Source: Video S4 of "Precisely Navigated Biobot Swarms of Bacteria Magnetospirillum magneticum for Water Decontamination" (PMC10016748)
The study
The authors grow the magnetotactic bacterium Magnetospirillum magneticum strain AMB-1, which makes magnetite crystals (magnetosomes) inside the cell, expose it to a custom-made controllable magnetic field, and test its motion and its use for taking a pesticide out of water.

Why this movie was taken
It is one of a set testing manual steering in different liquids (distilled water, growth medium, river water, tap water). Here cultured cells were centrifuged and transferred to water from the Vltava river. A rotating field (3 Hz, 5 mT) from two pairs of coils on an inverted microscope was directed with a joystick. Transmitted-light view, 100× optics; no fluorescent marker is described. After a title card there are four panels; the joystick icon and red arrow give the commanded direction: right (top left), up (top right), left (bottom left), down (bottom right). Thin coloured lines (green, red, blue, yellow) are tracking-software trajectories added to the video. Scale bar 10 µm. No clock is printed; frame interval not stated.

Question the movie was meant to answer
How do the bacteria in river water move when the field is directed each of four ways?

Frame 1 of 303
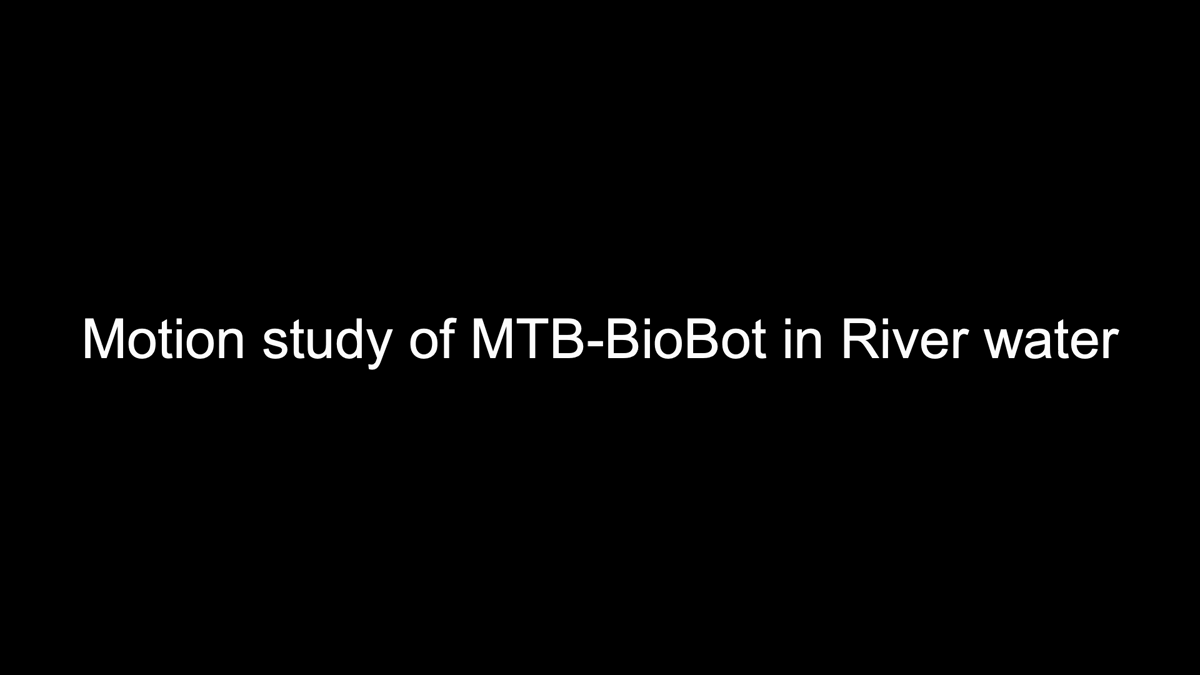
Magnetospirillum magneticum AMB-1 is a small helical bacterium that, from other work, carries a flagellum at each pole and a chain of membrane-bound magnetite crystals along its long axis. The actin-like protein MamK helps hold that chain in place, so the crystals' moments add up and the whole cell behaves as a compass needle. In nature the field only turns the cell; ion-driven flagellar motors provide the thrust, and oxygen sensing sets the swimming direction as this low-oxygen specialist searches for its preferred zone.

The experiment replaces the steady geomagnetic field with a 5 mT field, roughly a hundred times stronger, rotating at 3 Hz. A uniform rotating field supplies torque rather than pull, so net travel must come from the flagella, from the turning cell rolling along a nearby surface, or perhaps from its helical body acting as a screw. Bulk flow could also carry cells, but it should not follow the joystick through all four directions. River water adds a challenge, because its salts, particles and probably higher oxygen may weaken flagellar swimming while leaving the magnetite's torque intact.

No cells are visible yet: this title card only names the medium, so their motility and magnetic response remain unknown.

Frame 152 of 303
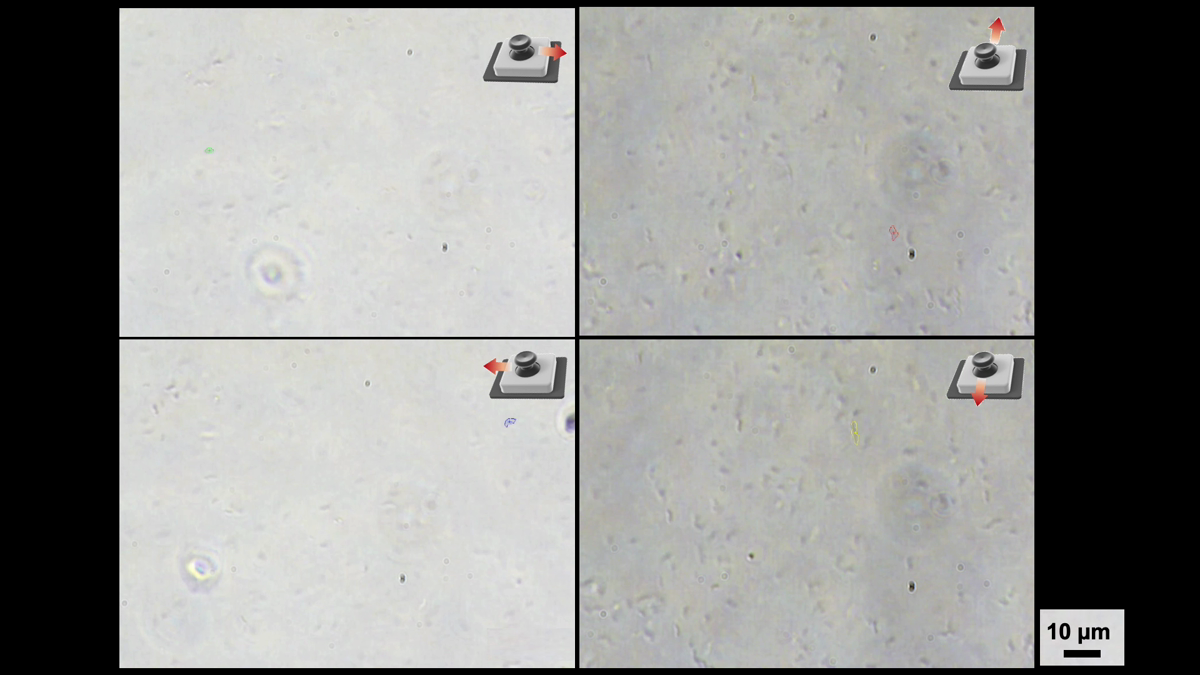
The cultured AMB-1 cells are now in river water under the rotating field, as many faint, short, slightly curved bodies. One cell per panel is marked by a closed loop, roughly 2 to 6 µm long, with a small mark at its centre. The loops are about the size of single bodies, so they are probably outlines of the tracked cells at their starting points; no path has been drawn and no travel can be read from them yet.

The magnetite chains already seem to be setting posture. In the up and down panels more than half of the clearer bodies lie within 30 degrees of the image's vertical, and in the left and right panels about half lie within 30 degrees of its horizontal, against a third expected by chance. The long axes therefore favour the commanded axis, as expected if each chain turns its cell like a compass needle toward the mean direction of the field. A cell turned fully around by the field each cycle should not keep one favoured axis. The spread is wide, so many bodies are aligned weakly or not at all. With only one view of the cells, neither steering nor flagellar thrust can be judged.

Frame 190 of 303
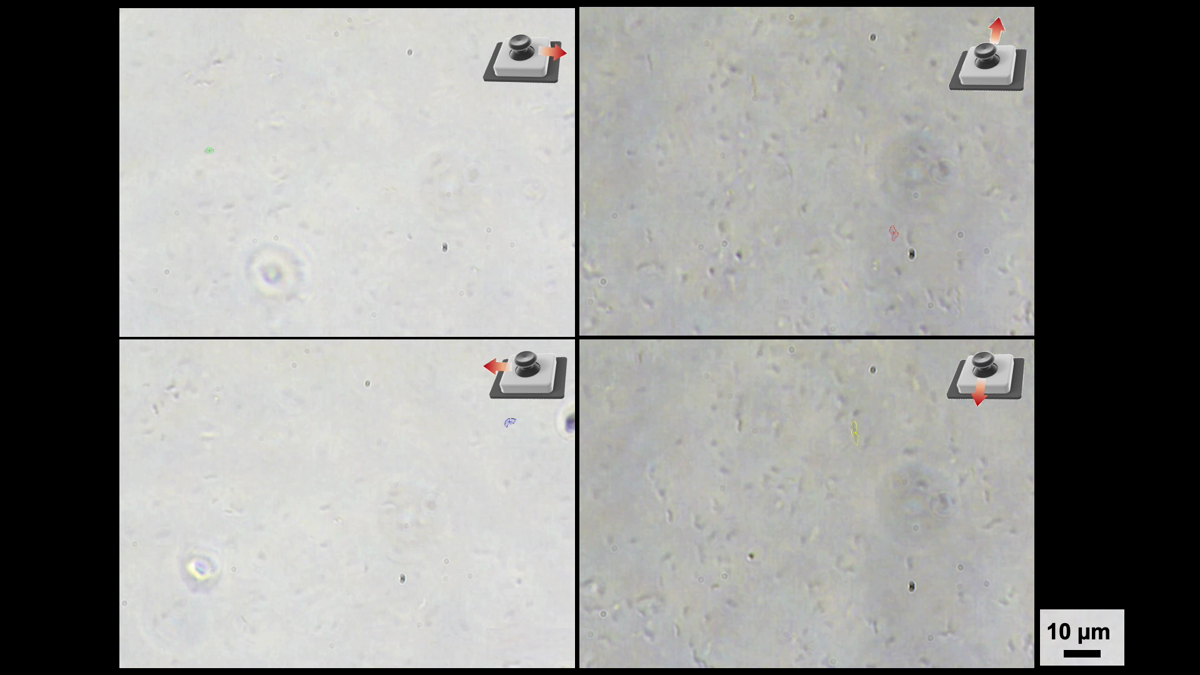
The AMB-1 cells neither travel nor turn over this interval: in all four panels every body keeps its position and tilt, and the outlines of the tracked cells stay exactly where they were.

Stillness this complete is not how bacteria in water behave. From physical estimates, Brownian motion alone should shift a cell this small by roughly a micrometre in a second, and a cell following a 3 Hz field would turn several times. Cells stuck to the glass could resist both flagellar thrust and magnetic torque, but adhesion would have to hold every body in four separate recordings without even a jiggle. A still image held on screen explains it far better, so the interval says nothing about flagellar motors or magnetic control in river water.

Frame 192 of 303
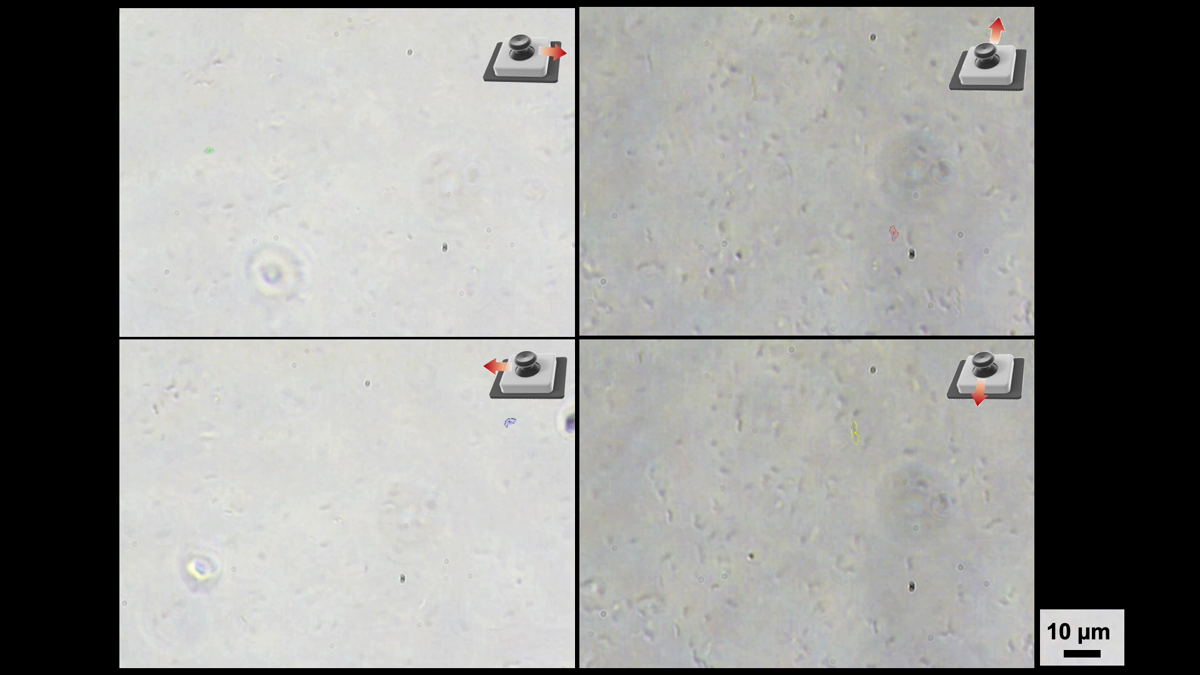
The AMB-1 cells still show no movement or turning: the outlines of the tracked cells and the bodies around them hold the same positions and tilts in all four recordings.

Over two frames, lack of travel alone would say little. If playback is near normal video speed, which is a guess, Brownian motion would shift a cell only a fraction of a micrometre. Orientation would be more telling, because a cell turned fully around by a 3 Hz field should swing through a large part of a right angle, or appear to shorten or lengthen, and none does. But the interval continues the same unchanging image, so held playback remains the reading and no new evidence about steering or flagellar activity is added.

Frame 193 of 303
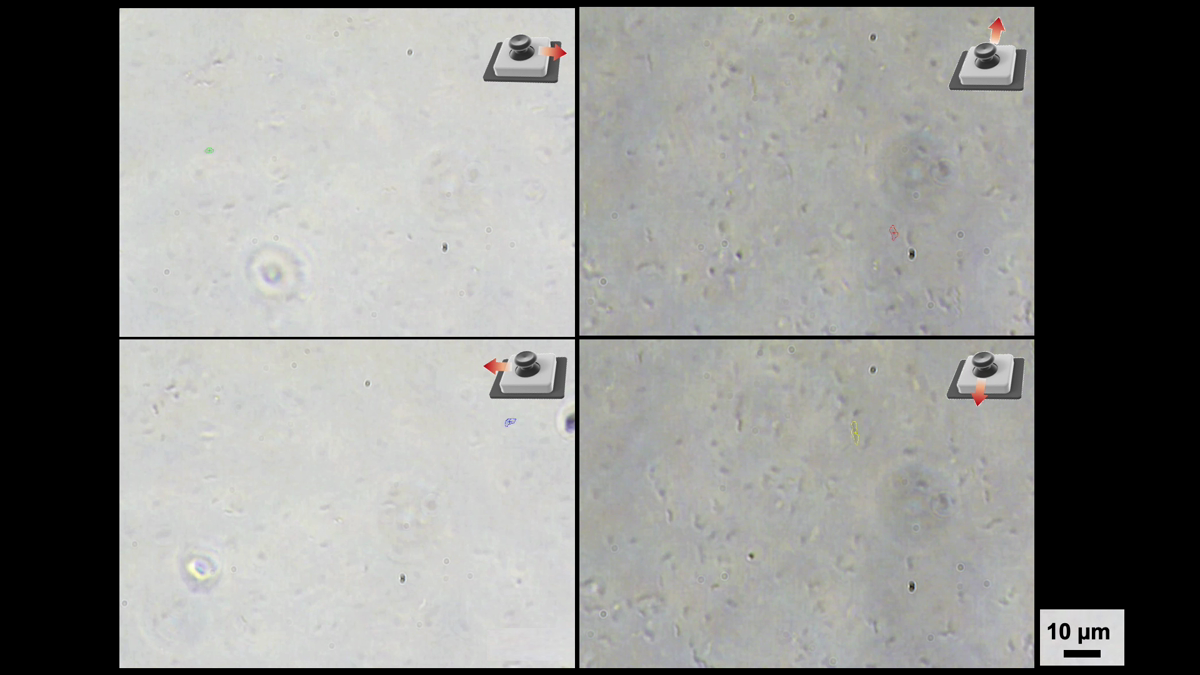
The AMB-1 cells neither travel nor turn over this single frame: bodies and the outlines of the tracked cells keep their positions and tilts. All four recordings darken together by a few per cent and fine detail shifts slightly, a change in the joystick icons as well. A change shared by four separate recordings and the drawn graphics comes from the video, perhaps a switch of clip, and not from the cells.

One frame is too short to judge rolling or flagellar swimming, and bodies on either side of such a switch cannot be compared for small turns. Magnetic control in river water is still neither shown nor ruled out.

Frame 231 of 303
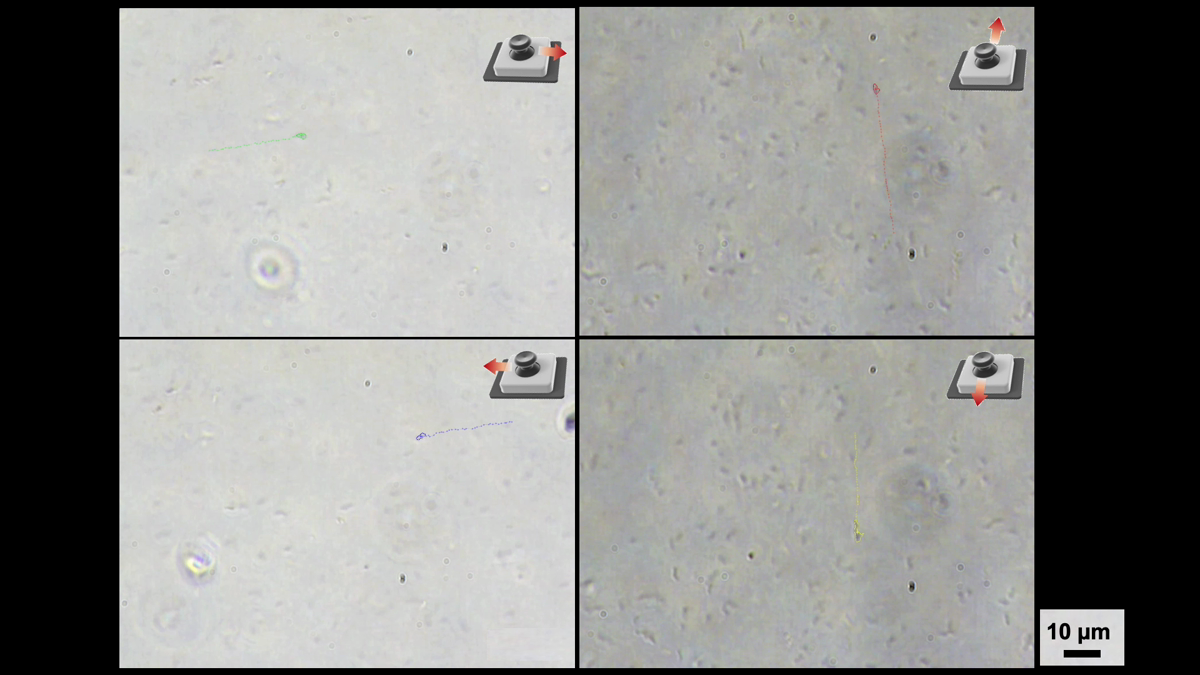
The AMB-1 cells are now swimming or being driven where the joystick points. The four tracked cells advance steadily, about 23 to 26 µm right, left and down and nearly 40 µm up. They are not alone: of roughly 100 traced bodies that moved more than 6 µm, nearly three quarters went within 30 degrees of the command, mostly at 0.3 to 0.8 µm per frame. About one in eight went the opposite way, and many others hardly moved. This mixture in one field, together with large ringed particles that shift only one or two micrometres, argues against bulk flow.

The moving bodies keep their long axes along the path, within 30 degrees in about nine sightings of ten, and seldom shorten to a round spot. That fits a magnetite chain holding the cell along the commanded axis while the flagella push. It fits poorly with cells rolling end over end, which should shorten twice per turn, unless playback hides the cycle. If playback is near 30 frames a second, a guess, the tracked cells move at roughly 20 to 30 µm/s, within or just below the 30 to 45 µm/s reported for swimming of a related Magnetospirillum (PMC9365388). AMB-1 runs by turning its two polar flagella in opposite senses and can swim either way along a field line (PMC7175107), which could explain the opposite-going minority; rolling on the opposite wall is another possibility. All headings are rotated the same way by about 10 degrees, probably a coil-camera misalignment.

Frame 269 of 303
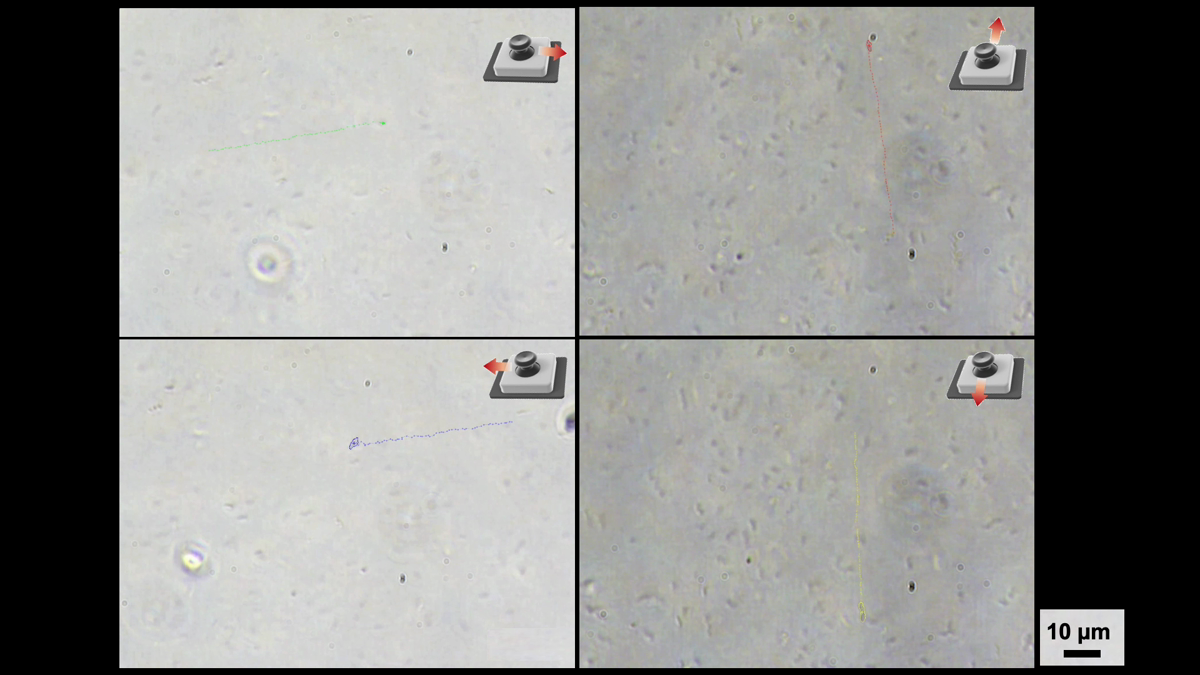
Three of the tracked AMB-1 cells keep obeying the joystick, gaining about 22 µm right, 18 µm left and 21 µm down on nearly straight paths at almost unchanged speed. Untracked neighbours do the same: among bodies that move more than 6 µm in these three recordings, about four in five follow the command and a few go the opposite way, while others stay nearly in place. The field is thus steering a sizeable part of the visible population, not just the cells chosen for tracking.

The upward cell gains about 12 µm and then halts together with every neighbour in its recording, and the other three recordings stop in the same abrupt way a few frames before the end of this interval. These are clips ending on a held frame, not cells sticking or motors stopping.

Until the halt, the absence of reversals in the tracked cells and the bodies lying along their paths fit flagellar swimming on an axis fixed by the magnetite chain. Rolling along the glass is not excluded by speed alone: if playback is near real time, the three cells cover about 6 to 7 µm per field turn, close to the no-slip limit for a tumbling 3 µm body, but no such tumbling shows. The large ringed particles have drifted only about 3 µm in total, in the same direction in both the right and left recordings, so flow does not carry the cells.

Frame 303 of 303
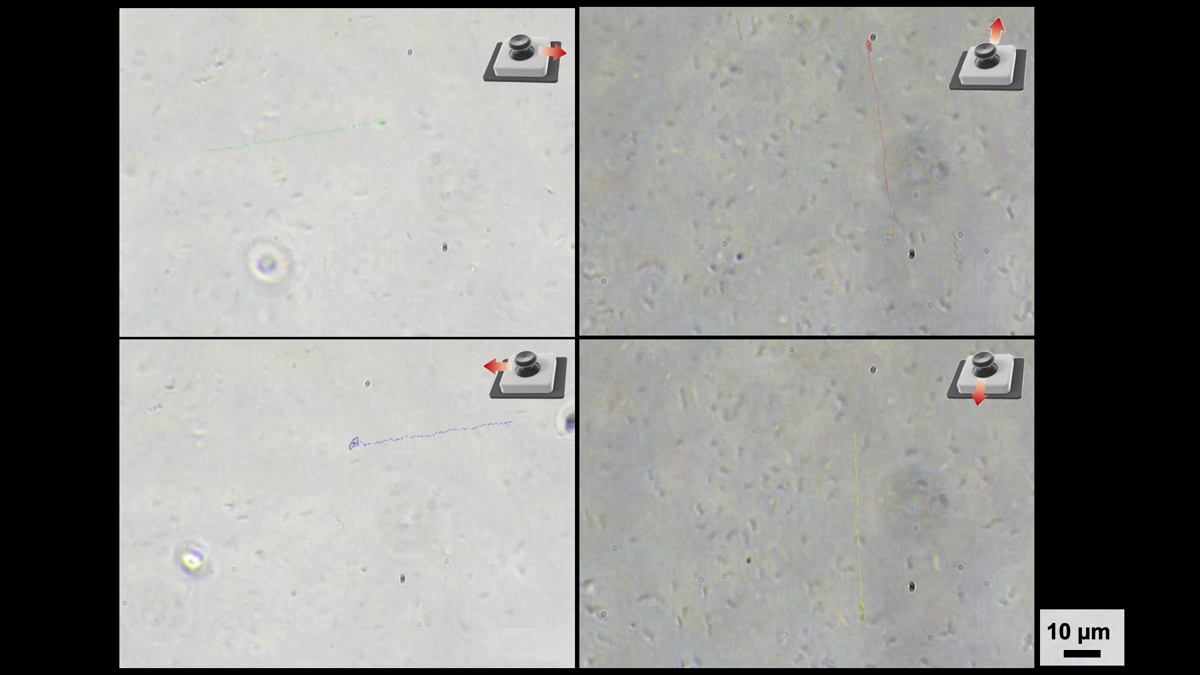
The AMB-1 cells show no further behaviour here. All four tracked cells stay at their end points, and untracked neighbours keep their position and tilt. Free bacteria this small should at least jostle by Brownian motion, so such shared stillness is best read as recordings held on their last frames, not cells sticking or flagellar motors stopping.

The finished paths summarise the response: one tracked cell per direction travelled about 42 to 51 µm, some 15 body lengths, nearly straight along the commanded heading. This supports the magnetite chain still coupling the cell to the field in river water. Flagellar swimming along a field-set axis is the likeliest source of travel, because the moving bodies lay along their paths and none was seen turning over, but without a field-off control or clock a torque-driven share cannot be excluded. Many neighbours followed the same heading, though not all.

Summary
*Magnetospirillum magneticum* AMB-1 holds its magnetite crystals in a chain, which, from other work, lets the field apply torque to the whole cell. A uniform field, rotating or not, turns cells but does not pull them. Net travel therefore needs flagellar thrust, a nearby surface to roll on or a screw-like body.

Frame 1 is a title card, and no clock is shown. From frame 152 to 193 a still image is held, with the tracked cells outlined at their starting points. Motion then begins in all four recordings. By frame 231 one tracked cell per panel has travelled along its commanded heading, about 23 to 26 µm right, left and down and nearly 40 µm up, and many untracked bodies move the same way. The up recording freezes near frame 244 and the others near 263, by which time the tracked paths total about 42 to 51 µm. The moving bodies keep their long axes along their paths and seldom shorten, which fits cells swimming on an axis set by the magnetite chain better than end-over-end rolling on the glass. Torque-driven movement is not excluded.

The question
In river water, cells move nearly straight along each of the four commanded headings. The tracked cells do so without visible reversal, and so do nearly three quarters of the roughly 100 traced bodies that moved more than 6 µm by frame 231. About one in eight went the opposite way, and many hardly moved. Large particles in the right and left recordings drifted only about 3 µm, both the same way, so bulk flow does not explain the opposite courses. Magnetic steering is therefore well supported for a sizeable part of the visible population. These counts are approximate, because faint bodies are lost and some cells may be counted twice. The movie does not give speed in real time or prove which propulsion acts. It has no field-off control, no turn made by a single cell, and no comparison with other liquids.

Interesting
First, a minority of cells travel opposite to the command at similar speed and with the same posture. They may swim with the opposite magnetic polarity, since AMB-1 can swim either way along a field line (PMC7175107), or roll on the opposite wall. Confidence that they exist is moderate to high; confidence in either cause is low. Reversing the field on single cells while recording their height would separate these.

Second, the upward cell covered about 1.5 times the distance of the other tracked cells between frames 193 and 231, and aligned neighbours ranged from about 0.3 to 0.8 µm per frame. Because speeds differ within one recording, playback rate alone cannot explain the spread. Cells may differ in flagellar activity, length, chain strength or distance from the glass. Confidence in the spread is moderate and in its cause low. Time-stamped tracking, followed by electron microscopy of the same cells, would help.

Third, the moving bodies lie along their paths although the field is described as rotating at 3 Hz. They may follow only its mean direction, or the video may hide the cycle. Confidence is low to moderate. High-speed imaging of bodies and flagella, with non-flagellated and non-magnetic mutants and a frequency sweep, would show whether motors or magnetic torque supply the thrust.

